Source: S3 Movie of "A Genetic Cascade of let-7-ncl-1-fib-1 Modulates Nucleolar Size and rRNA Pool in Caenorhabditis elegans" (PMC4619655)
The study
The authors ask how worms set the size of the nucleolus, where ribosomes are made. They compare wild-type worms with ncl-1 mutants, which have enlarged nucleoli, and look at the nucleolar protein FIB-1 (fibrillarin), which processes ribosomal RNA precursors.

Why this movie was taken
To follow FIB-1 in living embryos during early development. The strain is cguIs1: wild-type background with an integrated transgene (about a hundred copies) making FIB-1 fused to GFP under the fib-1 promoter and fib-1 3' UTR. This is the pseudo-colour version of the fluorescence recording in S2 Movie; S1 Movie is the phase-contrast view. Single panel. Colours stand for GFP intensity, not for different markers; no colour key, clock or scale bar is visible in the frames supplied. Taken on an inverted microscope with a 25× water objective. The methods give 30 s between recorded images; the interval between movie frames is not stated.

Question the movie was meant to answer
How do the level and distribution of FIB-1::GFP signal behave over time in an early embryo with normal ncl-1?

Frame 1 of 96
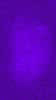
The system is a *C. elegans* embryo dividing inside its eggshell, where each interphase nucleus can build nucleoli around its ribosomal DNA. Fibrillarin (FIB-1) works there, methylating ribosomal RNA precursors as they are processed. In other studies of worm embryos, the early blastomeres rely largely on maternal ribosomes. Visible nucleoli appear after the first few divisions, as FIB-1 condenses from the nucleoplasm, and they dissolve at each mitosis. NCL-1, a TRIM-NHL protein related to fly Brat, normally limits nucleolar size. Because this transgene keeps the fib-1 promoter and 3' UTR, FIB-1::GFP can report regulation through either, here with NCL-1 active. The experiment asks when the protein accumulates and where it concentrates.

At the start, the embryo holds little detectable FIB-1::GFP: an elongated, embryo-shaped glow rises only slightly above background, with no distinct nuclei or compact nucleolar foci. The protein is therefore scarce or dispersed, which fits an embryo that has not yet assembled prominent nucleoli. Part of the glow may be autofluorescence. Multicopy transgenes are often silenced in the worm germline, so the maternal supply of the fusion could be low, with most made later by the embryo. Cell boundaries are not resolved and compression could hide small foci, so the exact stage remains uncertain.

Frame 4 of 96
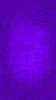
The embryo still shows no assembled nucleoli: FIB-1::GFP, if present, remains dispersed, without distinct nuclei or persistent foci. The diffuse glow rises slightly and fills more of the embryo from frame to frame. That could mean the fusion protein is beginning to accumulate, but the gain is small and the movie's compression may simply be resolving the outline better. Patchy brighter areas shift between frames, so they cannot be taken as nuclei.

If successive movie frames are 30 s apart, only about 90 s have passed. GFP usually needs many minutes to fold and become fluorescent, so any true increase this soon would probably come from protein translated earlier, not from a gene just switched on. Nucleolar assembly also depends on concentration: in other worm studies, FIB-1 condenses only above a threshold nuclear level. A low, dispersed pool would fit an embryo below it, though mitosis or blur could also hide nucleoli.

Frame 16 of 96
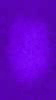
The embryo still keeps any FIB-1::GFP dispersed, and no nucleolus has assembled. The faint glow fills the embryo fairly evenly and, after a slight early gain, levels off by about the eighth frame. The rise suggested at frame 4 therefore did not continue, and was probably mostly the compressed image resolving rather than protein accumulating. Fine mottling inside the embryo changes from frame to frame and marks no stable nucleus or nucleolus.

This steadiness fits a small maternal pool, autofluorescence, or both, with little net synthesis of fluorescent fusion so far. If movie frames are 30 s apart, about six minutes have passed. Mitosis in early worm blastomeres usually takes only a few minutes, so mitotic dissolution alone becomes a less likely reason for the missing foci. Too little FIB-1::GFP to form detectable nucleoli is the simpler guess, but the endogenous, untagged FIB-1 is invisible here, so unlabelled nucleolar assembly cannot be excluded.

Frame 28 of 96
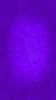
The embryo did not visibly change: its faint glow stays level and diffuse, and no nucleolus has formed. Small bright patches last no longer than the flicker between neighbouring frames.

The continued lack of any nuclear pattern is informative. In other worm studies, fibrillarin is imported into interphase nuclei and fills the nucleoplasm before it condenses, so even a pool too dilute to form nucleoli should make nuclei brighter than cytoplasm. No such nuclei stand out here, so much of the glow is probably autofluorescence or out-of-focus light, with little FIB-1::GFP, although blur and compression could hide weak nuclear enrichment.

If movie frames are 30 s apart, about 13 minutes have passed, approaching the length of an early blastomere cycle. That further weakens mitosis as the explanation. The embryo probably has not yet accumulated enough fluorescent fusion to reveal nucleoli.

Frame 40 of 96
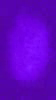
The embryo still forms no detectable nucleolus, and its FIB-1::GFP signal stays low and diffuse. The interior looks marginally brighter and more mottled by the end of the interval, but the gain is close to the flicker between frames. The brighter patches also keep moving, including one near an embryo pole, so none can be called a nucleus. If fluorescent protein is slowly starting to accumulate, the rise should continue and settle into fixed, rounded nuclei.

If movie frames are 30 s apart, almost 20 minutes have now passed, about one full cycle for many early blastomeres. Most cells should therefore have passed through interphase, so low fusion protein explains the missing foci better than mitosis does. Active NCL-1 could help keep it low by repressing fib-1 mRNA through the 3' UTR, but germline silencing of the transgene or late embryonic transcription would look the same here.

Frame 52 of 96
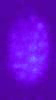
The embryo now accumulates FIB-1::GFP above its early level and begins concentrating it at discrete sites, the first credible sign of nuclear or nucleolar accumulation. The diffuse glow leads: between frames 40 and 48, signal above background rises by about a fifth with almost no gain in focal contrast. A rounded focus near one pole then appears at frames 47-48 and persists, brightening, while several more emerge across the embryo from frame 49. By frame 52 the mean is up by almost half. Unlike the earlier mottling, these sites hold their places as contrast grows.

This order suggests a growing pool of fusion protein rather than mere redistribution of a maternal one, although single-frame brightness jumps make the exact start uncertain. Because GFP must fold and mature, transcription probably began earlier, during the apparently quiet period. Scaled to a typical 50 µm worm embryo, the patches are roughly 5 µm wide, suggesting nuclei filling with fibrillarin or nucleoli blurred to that size. Sites differ in brightness, perhaps reflecting depth, lineage or cell-cycle phase. NCL-1 evidently does not prevent this onset.

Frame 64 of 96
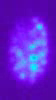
The embryo is now accumulating FIB-1::GFP quickly in nuclei or nucleoli. The sites seen at frame 52 brighten steadily to frame 64, mostly in place, and more than a dozen now stand out. The glow between them does not fade enough to supply this gain, so redistribution of a maternal pool is an unlikely sole cause. A focus shift also fits poorly, since sites across much of the embryo brighten together. New fusion protein, or maturation of recently made GFP, is the better explanation, probably from zygotic transcription begun earlier.

Accumulation is uneven: two neighbouring sites in the interior and one near a pole lead, while one flank toward that same pole stays dim. Lineages may differ in onset, expression or cycle length, but depth and overlapping nuclei could also contribute. No bright site dissolves, so no mitosis is evident among them. Blur still hides the boundary between nucleolus and nucleoplasm, so brightness here does not measure nucleolar size.

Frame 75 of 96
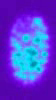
The embryo appears to pass through a wave of nucleolar disassembly and rebuilding while its FIB-1::GFP pool grows. From frame 64 to 68, most foci fade as the glow between them rises, leaving only two blurred interior maxima. That fits nuclei entering mitosis, when fibrillarin leaves the nucleolus and nuclear envelope breakdown lets it spread through the cell. From frame 69, foci sharpen again, some in new places, including a pair in the interior toward the pole with the dim flank, as expected if daughter nuclei are re-importing FIB-1 and condensing it. At 30 s per frame, the whole sequence takes about five minutes, plausible for mitosis. A brief focus shift could mimic it, since the embryo outline also softens and chromosomes are unlabelled.

By frame 75, foci and the regions between them far exceed frame 64, so recovery alone cannot explain the gain; new or newly maturing fusion protein probably adds to it. The dim polar flank still lags, which favours lineage or depth differences over a uniform onset.

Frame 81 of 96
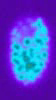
The embryo keeps loading FIB-1::GFP into nuclei after the probable mitotic wave. The number of distinguishable foci rises only slightly by frame 81, but new ones stand out along the flank beside the dim region and at the far pole. The brightest interior site intensifies by frame 78 and holds. A neighbour first evident at frame 76 strengthens until it is clearly the second brightest. Signal between foci also rises, so new or maturing fusion protein probably adds to post-mitotic re-import. Because nuclei overlap in depth, these foci do not count cells.

Cells are not in step. One broad interior patch resolves into separate sites, part of which then weakens, and a polar focus peaks around frame 78 before fading. Local mitosis could explain this, as could nuclei moving in depth. The isolated focus beside the dim flank has a core about 3 µm wide in a broader halo, suggesting a nucleolus within nucleoplasm, though blur prevents sizing it. The dim flank's persistence favours lineage-specific expression or silencing over simple delay, but does not settle it.

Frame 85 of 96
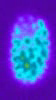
The embryo continues concentrating FIB-1::GFP in interphase nuclei, with no sign of another embryo-wide mitotic fade. The leading interior site brightens almost steadily and tightens into a compact core by frame 85, as expected if imported fibrillarin is condensing into a nucleolus. Its neighbour also strengthens, most sharply at frame 85, as both drift together toward one flank. Two sites on the opposite flank strengthen too, and signal between foci rises, so continued synthesis or GFP maturation probably contributes.

Several foci shift relative to one another, most clearly in the last step, and one site below the dim region spreads and weakens. Cell rearrangement, local mitosis or changing depth could explain this. One of the interior sites has led since frame 64 and stayed visible through the fade at frames 64-68, but its present neighbour emerged only at frame 76. They could be gut precursors, which in other embryos move inside early and lengthen their cycles by adding a G2 phase (PMC9641140), but stacked nuclei would also look brighter. The dim region mostly persists. One edge patch there brightens only at frame 85, too briefly to show delayed onset.

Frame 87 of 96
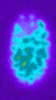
The embryo keeps accumulating FIB-1::GFP while its interior nuclei move. The leading site holds near its peak brightness through frame 87. As it does so, it and its neighbour move about 2-3 µm further toward one flank, assuming a 50 µm embryo, continuing the drift seen before frame 85. A third interior site nearer the dim region strengthens to join them. Signal between these sites also rises, so synthesis or GFP maturation probably continues, though nuclei crowding or stacking there could add to it. The flank foci opposite move less and blur together, which fits cell rearrangement better than whole-embryo drift; partial rotation within the eggshell is also possible.

The dim region is not empty: two faint, rounded spots near its pole sharpen and hold through frame 87, probably nuclei with little fusion protein. That supports low expression there over missing or out-of-focus cells. The edge patch I called too brief at frame 85 has persisted and widened, so delayed onset, or a brighter cell moving in, is now plausible there.

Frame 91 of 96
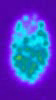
The embryo is spreading FIB-1::GFP accumulation to late-starting cells while the early leaders change places. In the dim region, one of the two faint polar spots brightens clearly by frame 91, its partner stays weak, and a third spot nearby strengthens modestly. The edge patch gains a compact core from frame 89, probably a nucleolus condensing. Delayed onset therefore explains at least part of this region better than lasting silencing, which I favoured earlier, though nuclei moving into focus could contribute.

The former leading interior site spreads and fades from frame 88 to 90, leaving its flank-side neighbour brightest. Mitotic release of fibrillarin fits that speed, but so does a nucleus changing depth; no daughter pair can be identified. Signal also fills the gap between the interior and the opposite flank, and strengthens toward the far pole. With so many regions gaining, new or maturing fusion protein probably adds to any redistribution, although crowded nuclei now blur together, hiding individual nucleoli.

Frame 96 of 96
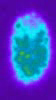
The embryo appears to enter a second wave of nucleolar dispersal as the movie ends, while its FIB-1::GFP pool keeps growing. From about frame 92, many foci blur into the rising signal between them; focal contrast falls by nearly a third by frame 96, yet mean signal rises by 5-10%. This repeats the pattern of frames 64-68 and fits fibrillarin leaving nucleoli as many cells enter mitosis. Nuclear crowding or a focus shift could also blur foci, and no re-formation is recorded to confirm it. The rise in total signal still points to continuing synthesis or GFP maturation, with no plateau.

Cells are not all in step. One beside the dim pole tightens its signal into a round core, probably a nucleolus. On the opposite flank, one focus fades at frame 92 and another disperses by frame 96. Part of the dim pole stays low. The leading interior site remains compact and gains a nearly equal neighbour. Because the leader never disperses first, a second nucleus brightening or moving into focus is likelier than a division.

Overall, wild-type NCL-1 allows a late, uneven but sustained rise. Whether it limits that rise needs the *ncl-1* mutant, and transgene copy number may exaggerate it.

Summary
Fibrillarin (FIB-1) enters interphase nuclei and concentrates in nucleoli, where it helps process ribosomal RNA. Because the fusion uses the fib-1 promoter and 3' UTR, its level can reflect transcription, mRNA regulation and protein stability. Times below assume 30 s per movie frame, which is not confirmed.

For about the first 20 minutes (frames 1-40), the embryo shows only a faint, even glow, with no resolvable nuclei or nucleoli. The diffuse glow then rises by about a fifth (frames 40-48) before persistent foci appear around frames 48-52 (about 24-26 min); by frame 64 (about 32 min) more than a dozen stand out. Most foci blur between frames 64 and 68, then sharpen, consistent with mitotic release and re-import; total signal keeps rising throughout. By frame 85 (42 min), many foci are bright, while one pole lags. From about frame 92 foci blur again, probably a second mitotic wave that the movie does not see completed. Signal is still rising at frame 96 (about 48 min), with the pole partly filled. Foci and the regions between them rise together, so new synthesis or GFP maturation is likelier than redistribution alone. Transcription probably began before the foci appeared.

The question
With ncl-1 normal, FIB-1::GFP stays low and diffuse, then becomes nuclear or nucleolar and rises without a plateau. In the companion greyscale recording, displayed signal above background grows roughly six- to sevenfold from frame 28 to 96. Its distribution is uneven in space, with interior and flank sites leading and one pole following late, and it changes in time as foci disperse and re-form. Frames 1-40 show the low phase, 40-64 the onset, and 75-96 the continued rise and regional differences.

The movie answers the question partly. The overall trend is clear, but display scaling is unknown, so the rise is only relative. Blur hides nucleolar boundaries, stage and real interval are uncertain, and this is one embryo with a multicopy transgene. It cannot show what NCL-1 contributes; that needs matched ncl-1 mutants.

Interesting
1. The early embryo shows no nuclear FIB-1::GFP (frames 1-40), although wild-type embryos carry untagged nuclear fibrillarin and form nucleoli from about the 6-8-cell stage (PMC3388055). Germline silencing of the transgene or repression through the 3' UTR could keep maternal fusion scarce. Confidence in low signal is high; in the cause, low. Test by comparing maternal with paternal inheritance, a single-copy GFP knock-in, and 3' UTR swaps with and without ncl-1.

2. Cells start at different times: interior sites lead from frame 64, while one pole lags and partly catches up (frames 85-96). Lineages may differ in transcription, NCL-1 activity or cycle length, though depth could contribute. Confidence is moderate for unevenness, low for lineage. Test with histone-marker lineage tracing and three-dimensional imaging.

3. Most foci fade together at frames 64-68 and re-form from 69, and many fade again from about frame 92, suggesting repeated, near-synchronous mitoses. Contrast halves in the first fade while total signal rises, which fits release rather than loss of protein. The fades begin about 28 frames apart, or 14 min at 30 s per frame. That is rather short for a worm cell cycle at this stage, so the real interval may be longer. Confidence is moderate for the first wave, lower for the second, because a focus shift could mimic them. Test with a chromosome marker and z-stacks, measuring total signal and reassembly time per nucleus.

